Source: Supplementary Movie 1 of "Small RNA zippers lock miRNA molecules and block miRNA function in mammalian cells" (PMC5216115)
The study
The authors design LNA-modified DNA oligonucleotides, called small RNA zippers, meant to bind a chosen microRNA end to end. They test them in human breast cancer cell lines, including in scratch-wound migration assays with a zipper against miR-221.

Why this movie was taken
It is the control condition of the migration assay. MDA-MB-231 human breast cancer cells were transfected with a control oligo; companion movies show cells given the miR-221 zipper or a version without the one-nucleotide gap. A confluent layer was scratched with a pipette tip (wound described as about 300 µm wide), washed, and kept in medium with 0.1% serum. Single panel, greyscale transmitted-light view; no fluorescent marker is described. The cell-free strip runs vertically between two cell sheets. One image every 15 min for 48 h (193 frames); no clock is printed. Printed scale bar 250 µm; by this bar the gap looks wider than the stated 300 µm. The condition is identified from the caption and file order, as no label in the frames names it.

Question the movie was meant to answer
How do control-transfected cells on either side of the scratch behave over 48 h, and what happens to the width of the gap?

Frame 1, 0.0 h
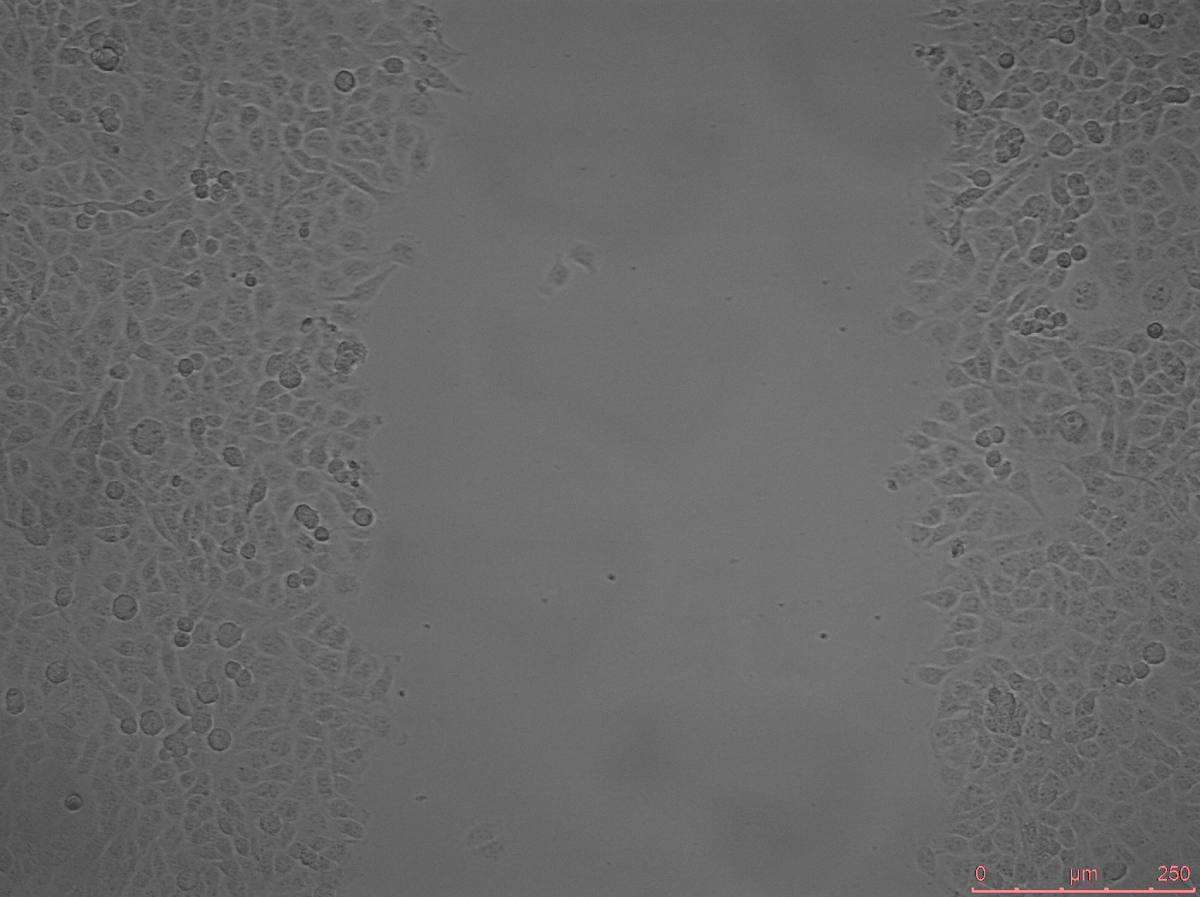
MDA-MB-231 cells are triple-negative breast cancer cells with a mesenchymal character: in other work they express little E-cadherin, hold neighbours loosely and migrate well as individuals. Scratching frees one side of each border cell from contact. Such cells normally respond by extending actin-driven lamellipodia through Rac and Arp2/3, gripping the substrate through integrins and pulling the rear forward by myosin contraction. miR-221 is reported to favour migration in breast cancer by repressing targets such as TRPS1. The control oligo should leave that activity intact, so this movie sets the baseline against which the zipper is judged. The 0.1% serum should restrain division, though not abolish it, so gap closure should reflect mainly movement.

At the start, both sheets are dense, their cells packed into flattened polygons, and the bare strip is roughly 600 µm wide by the scale bar. The borders are ragged, and most edge cells have not yet spread into the space, although a few already taper or point toward it. A few stray cells lie within the strip, probably survivors of the scratch. Scattered round cells, some paired, sit on or within the sheets; they could be dividing, dying or loosely attached, which one frame cannot settle. A few very large cells are probably polyploid.

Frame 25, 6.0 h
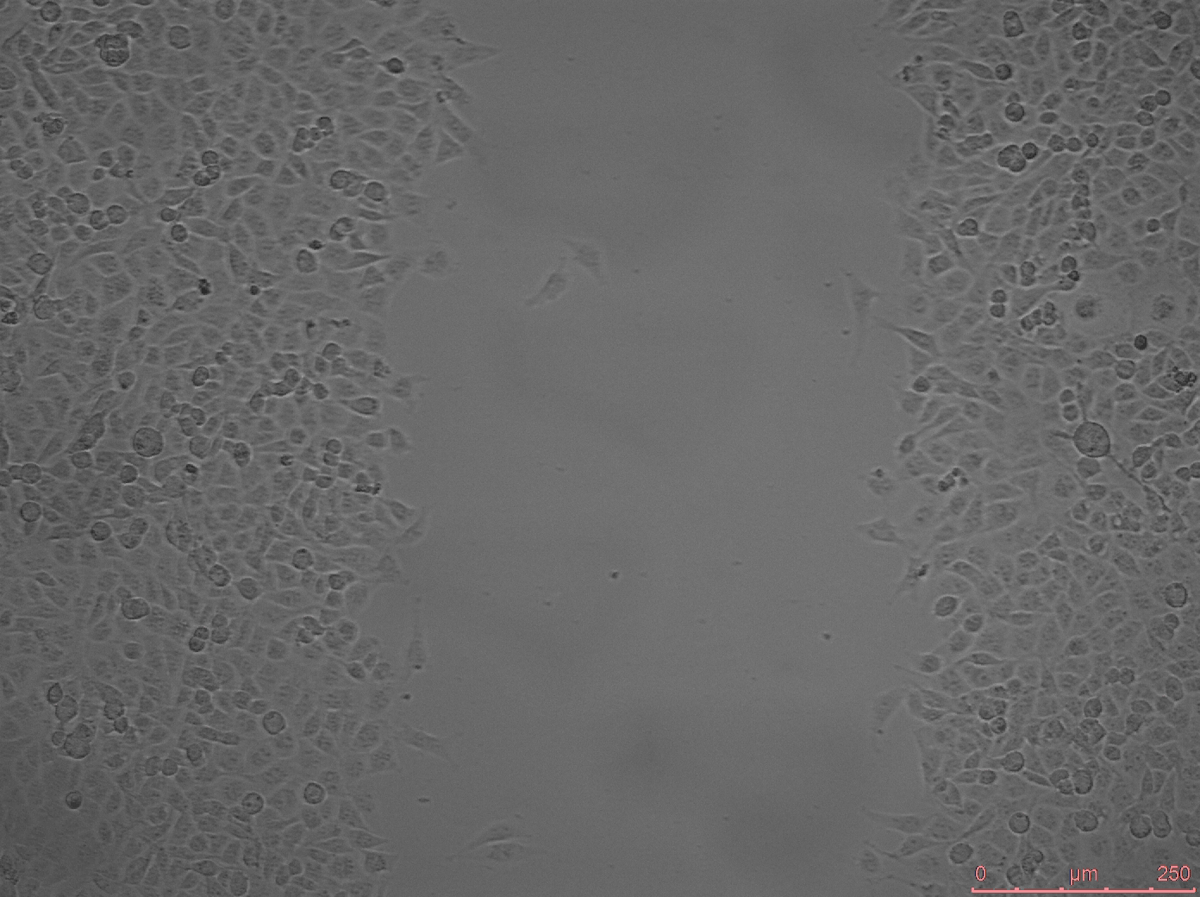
Border cells have polarised and begun to crawl, but the advance is slow: the strip has narrowed by only about 50 µm, a few micrometres per hour per side. Many edge cells now taper into the gap, which fits lamellipodia pulling them forward. On the wider-spaced edge, one cell gradually leaves its neighbours and ends isolated with a long thin process, and an elongated cell behind it points the same way. Such separation suggests weak cell-cell adhesion, as expected of this line. The strays have spread and elongated with little net movement, so free space alone has not driven directed travel; neighbours probably bias edge cells outward.

Some round cells are evidently mitotic: near that edge, single rounded cells become pairs between 3 and 4 h, and one pair then appears to flatten. Division therefore persists in 0.1% serum. One giant cell rounds up by 3 h and stays round, perhaps in prolonged mitosis or under stress.

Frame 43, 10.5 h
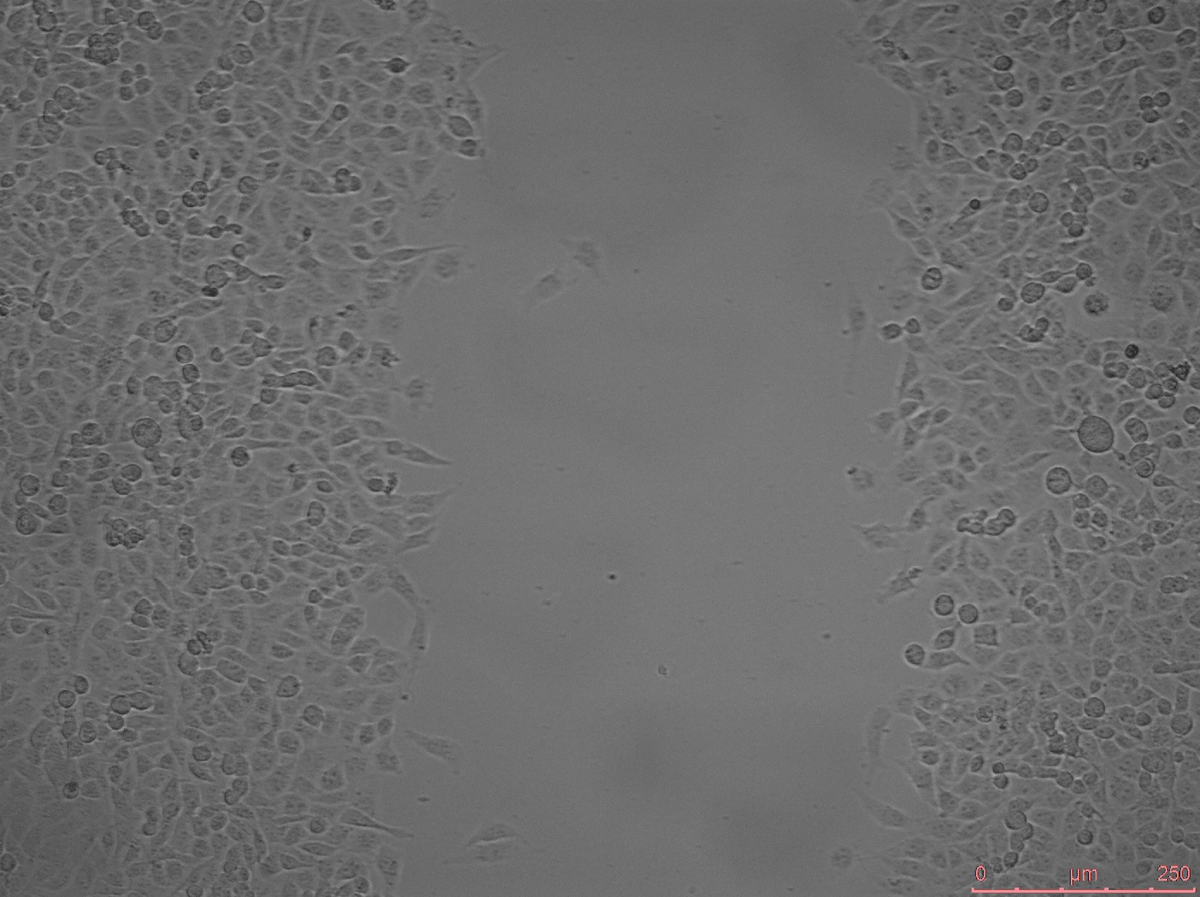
The front is still creeping rather than streaming: border cells reach further into the gap, but it narrows by only about 20-30 µm in 4.5 h, no faster than before. On the denser edge, several cells now end in tapered protrusions, and one near the lower border lies largely detached, again suggesting loose adhesion. The strays and the isolated cell on the opposite edge remain almost in place, so the cells can elongate without translocating; weak traction or low-serum signalling could limit them.

The elongated cell behind that isolated cell extends until it appears to touch it by 9 h. By 9.8 h a rounded pair occupies its place, and the two bodies have moved slightly apart by 10.5 h. It most likely divided, which would interrupt crawling because mitotic cells dismantle most of their adhesions. More round clusters within this sheet suggest further divisions, so proliferation probably contributes cells.

The giant cell is still round after more than 7 h. Its longest process has shortened to a beaded strand, but a thin process toward the wound persists, so it remains tethered; mitotic arrest or stress fits better than normal mitosis.

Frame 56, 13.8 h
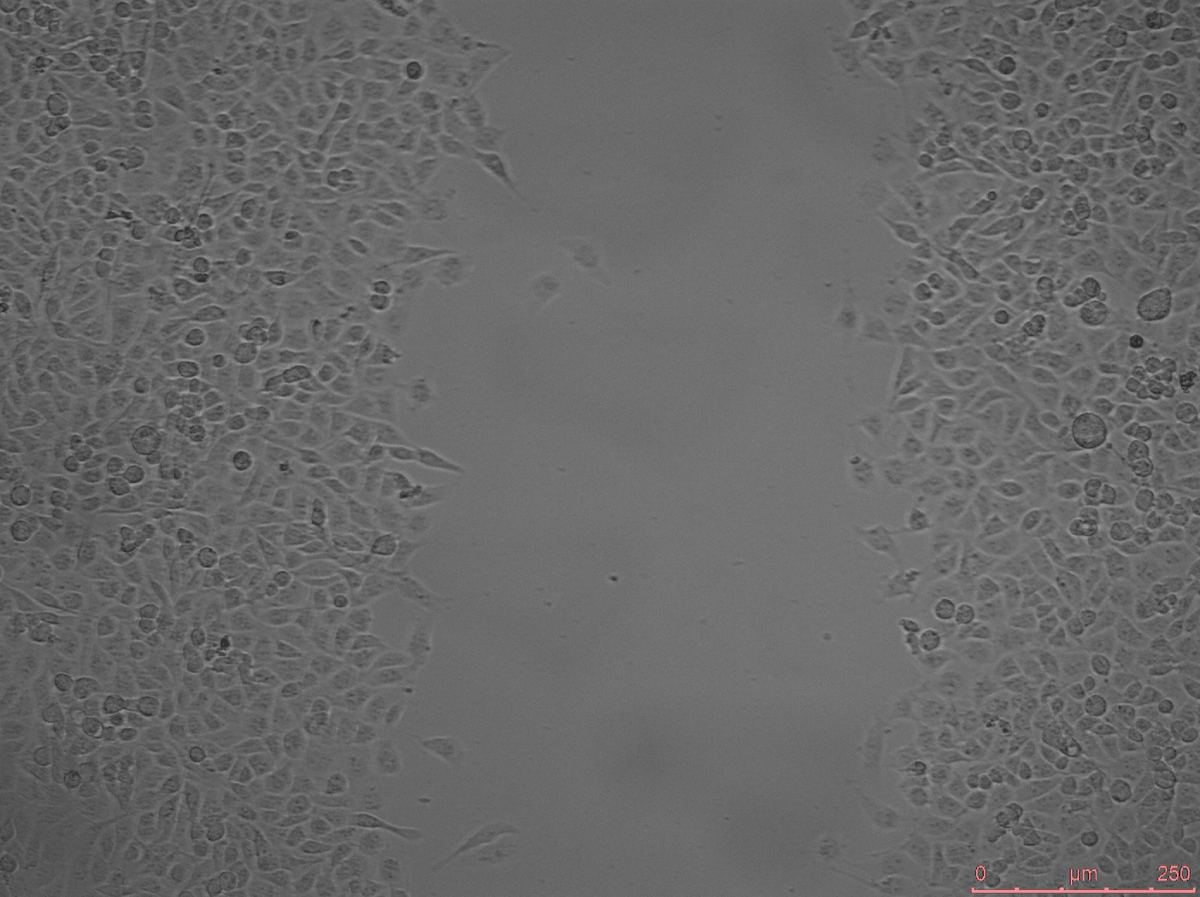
Division, re-spreading and slow crawling are all now visible at the border, but the front as a whole still creeps: the gap narrows by perhaps 10-20 µm in just over 3 h. The rounded pair behind the isolated cell flattens from 11 h, strengthening the division reading. The gap-side daughter tapers outward and spreads up to the isolated cell by 12 h, probably by rebuilding integrin adhesions and a lamellipodium as it leaves mitosis. Just behind, another round cell becomes a pair by about 13 h, so mitosis is putting new cells right at the edge.

On the denser edge, one cell elongates and advances roughly 30 µm, with a long process into free space. It outpaces its neighbours, so migration differs markedly from cell to cell. The strays again move little.

The first giant cell remains round after more than 10 h, and a second very large cell rounds up at about 12-13 h. Delayed polyploid mitosis or stress could explain both; neither visibly divides.

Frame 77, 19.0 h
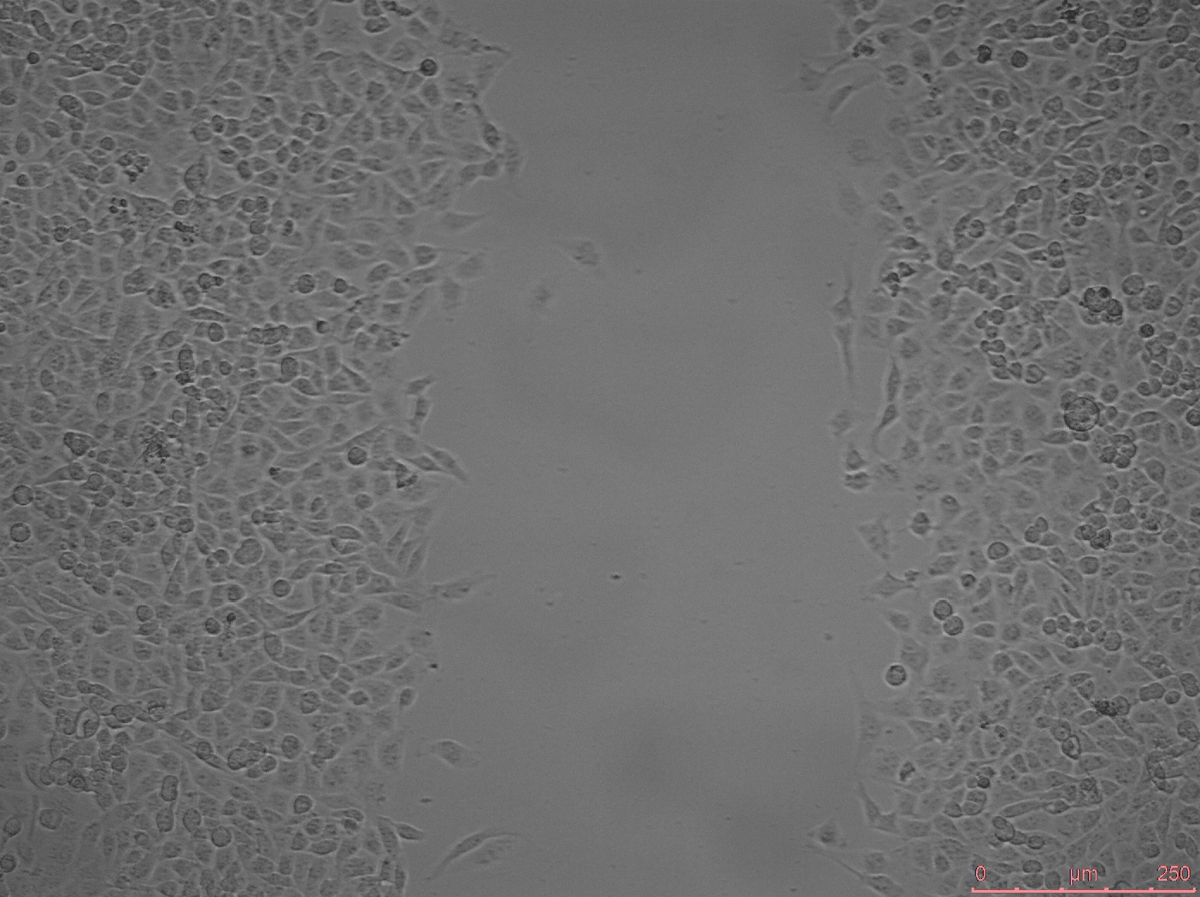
Division now reshapes the leading edge as much as crawling does. The isolated cell ahead of the wider-spaced edge rounds up by 16.2 h, becomes a pair by 17.0 h, and its daughters are long and bipolar by 18 h. They spread along the wound rather than across it, probably re-extending along the division axis, so this division adds cells at the front without driving them inward. Another border cell below them divides at about 17-18 h. On the denser edge, the far-advanced cell rounds by 15.5 h, losing its long process, and is a pair by 16.0 h, when two other border cells there also cleave; their daughters re-spread by about 18-19 h. Mitosis thus repeatedly halts leaders, yet the gap still narrows by about 30-40 µm, unevenly, close to its earlier pace; the strays barely move.

The second giant cell appears to split into smaller bodies by 14.5 h, so it probably divided after all. A neighbouring giant rounds, then breaks into a lobed cluster by 17.2 h, through multipolar division or apoptotic blebbing. The first giant stays round but becomes knobbly, which may be blebbing.

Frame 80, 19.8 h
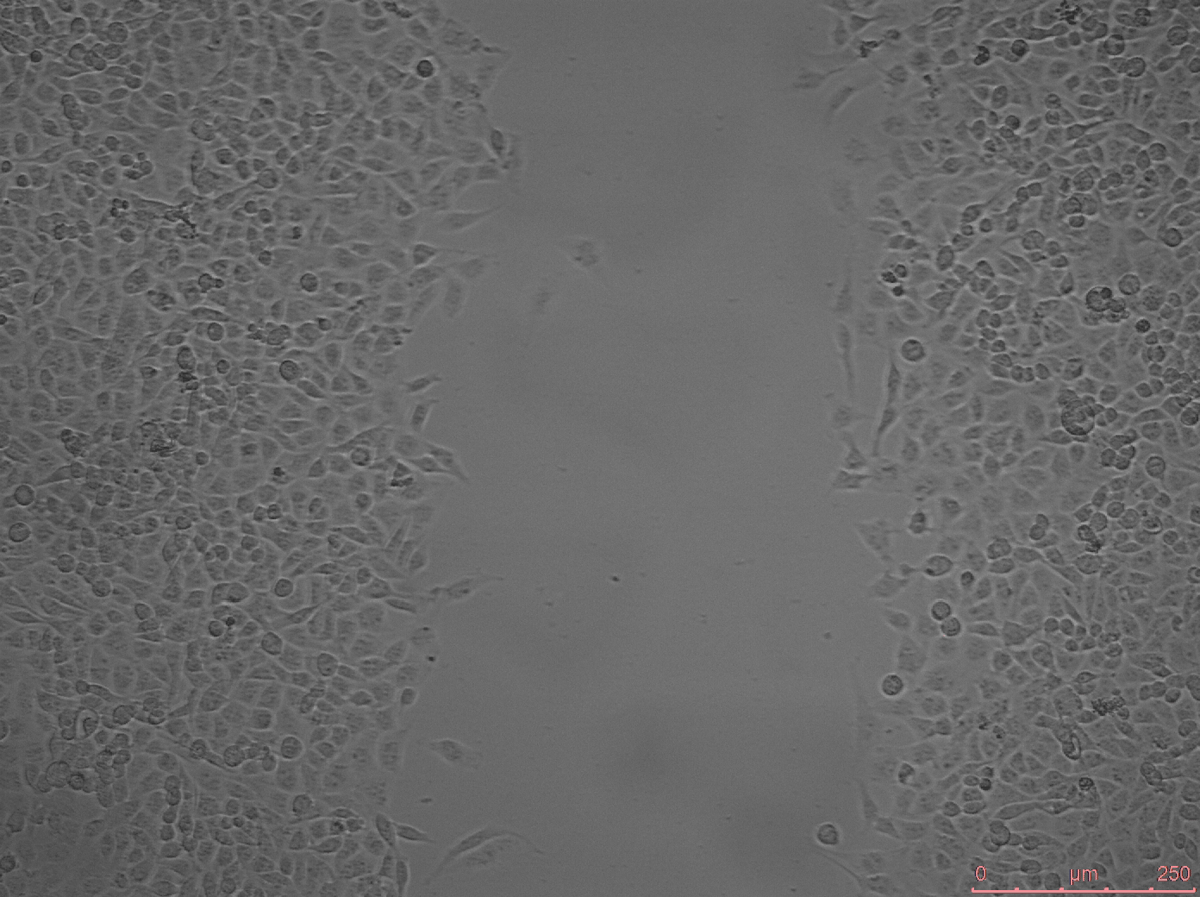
Border cells on the wider-spaced side are entering and leaving a rounded state while the gap hardly changes, as expected over 45 min at the earlier rate. Just behind the elongated cells at that edge, a flat cell becomes angular by 19.2 h and a smooth sphere by 19.5 h. A spread cell near the lower end of the same border draws in and rounds over the same period. Such fast, smooth rounding fits mitotic entry, when Cdk1 activity loosens integrin adhesions and RhoA-driven actomyosin stiffens the cortex. Neither has divided yet, so detachment or stress remains possible.

The reverse step is visible nearby: the compact daughters of the border cell that divided at 17-18 h flatten and extend points, probably as adhesions and protrusions re-form. Re-spreading thus takes longer than rounding, so each division costs a border cell well over an hour of crawling. The first giant cell stays round and lobed, still without clear division.

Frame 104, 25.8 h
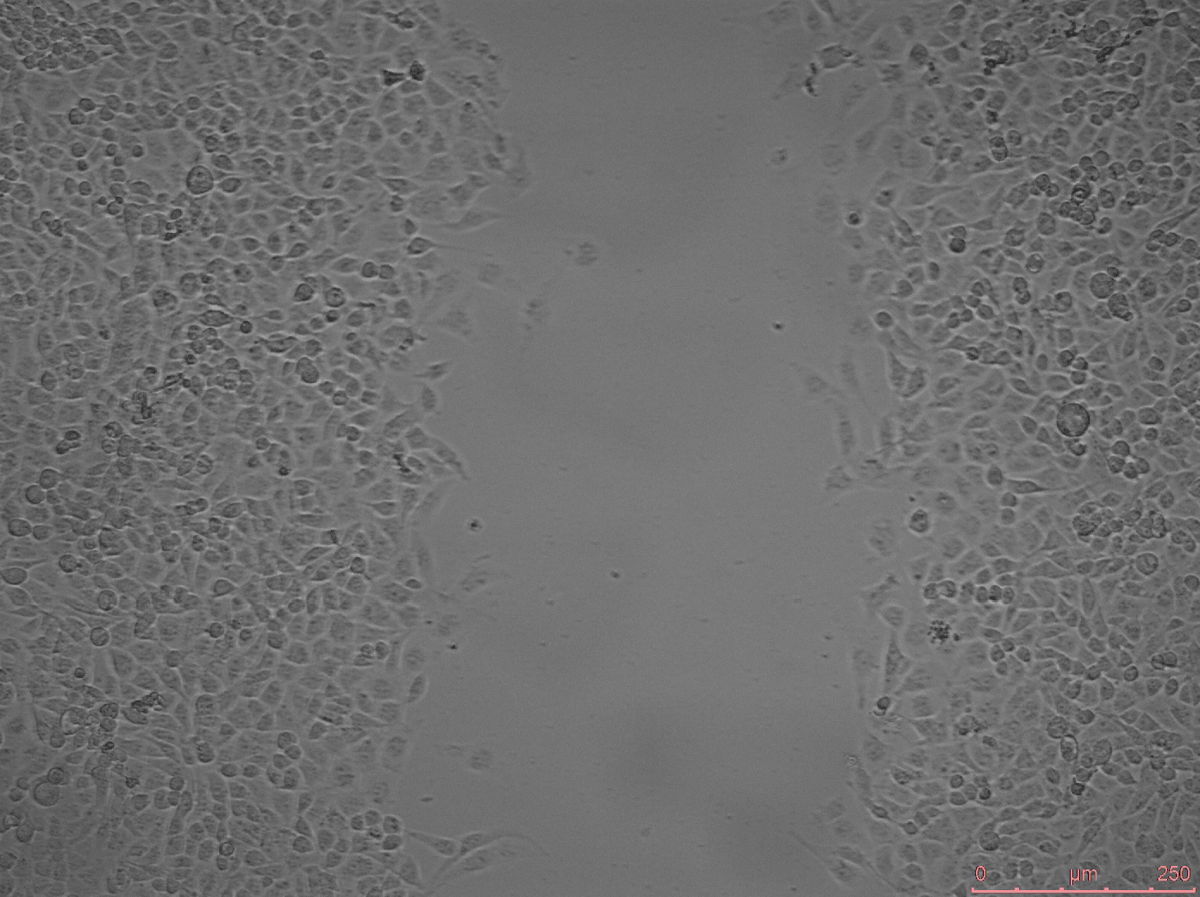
The front slows while its cells keep dividing: the gap narrows by about 20 µm in 6 h, roughly half the earlier pace. The round cell behind the elongated border cells becomes a pair by 20.8 h and re-spreads over the next hours, supporting the mitotic reading; the lower one is a pair by 20.2 h. On the denser edge, a border cell rounds by 21.5 h, is a pair by 22.2 h and then flattens. One elongated cell on the wider-spaced edge now turns from along the wound to into it, advancing about 20-30 µm, so division need not fix direction for long.

Cells are also being lost. One member of a round pair just behind that edge collapses into a dark granular cluster by 20.0 h, within a single 15 min interval, fitting apoptosis, perhaps under low serum. A lower border cell that has been round since at least 12.2 h stays so until about 25.5 h, far too long for normal mitosis, then shrinks abruptly to a small dark body.

The first giant becomes a smooth sphere, still undivided. Its lobed neighbour is now a large sphere beside smaller lobed bodies; unequal multipolar cleavage, bleb retraction or failed cytokinesis could each leave this picture.

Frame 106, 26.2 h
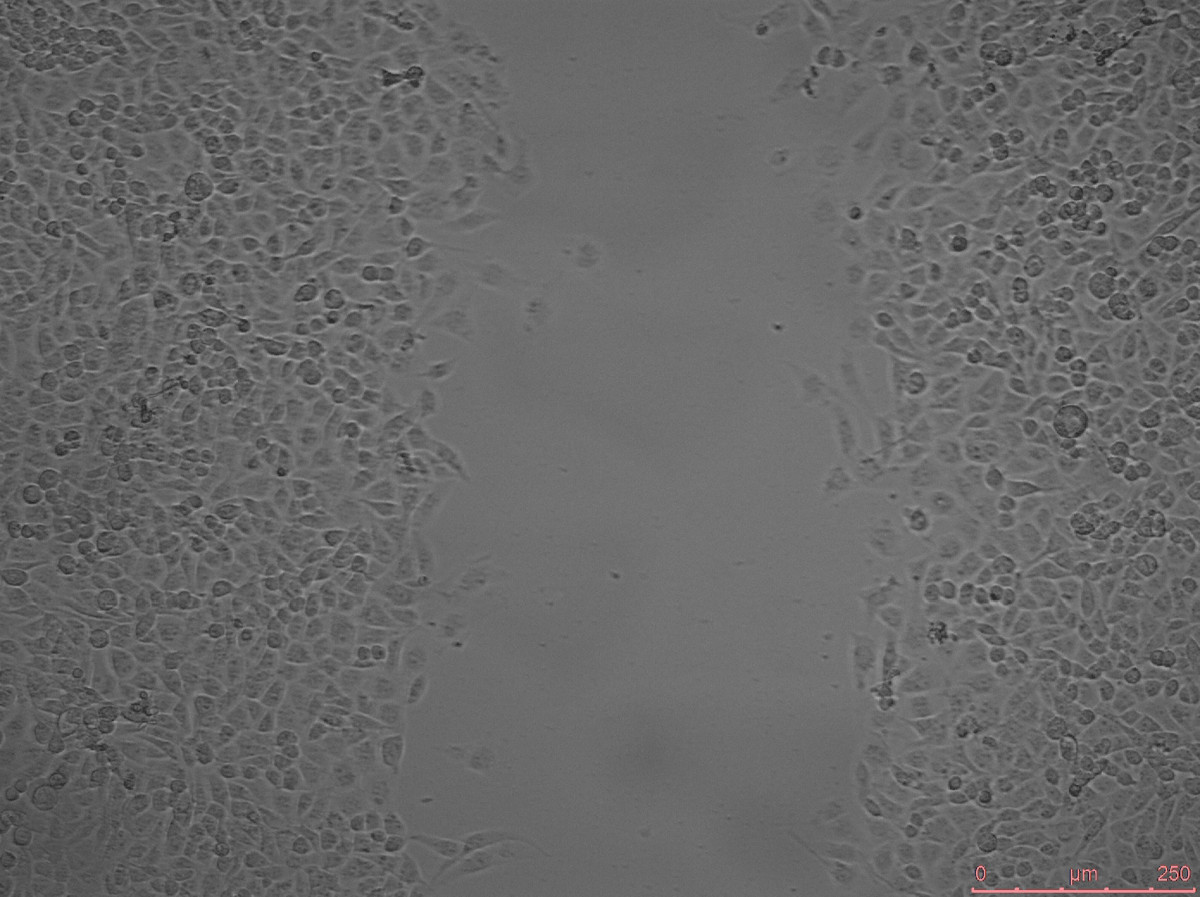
Cells are dividing and apparently dying at the wider-spaced edge, while the gap stays the same width, as expected over half an hour at the earlier rate. Near the upper end of that border, an angular, still partly spread cell becomes a sphere by 26.0 h and a pair by 26.2 h. That sequence fits mitosis, with the final steps passing quickly: an actomyosin ring can cleave a cell within one 15 min interval. Further down, another border cell draws in toward a rounder shape, perhaps entering mitosis, though it has not divided.

Near the lower end, the small dark body at the base of a tapered border cell becomes lumpy by 26.2 h, with ragged material around it. It is what remains of the cell that had stayed round for about 13 h. This resembles apoptotic blebbing, in which caspases activate ROCK1 and the cortex contracts violently, but shed debris could look similar. The tapered cell itself stays spread, so the edge has not lost a crawling cell here.

The first giant cell remains round and undivided.

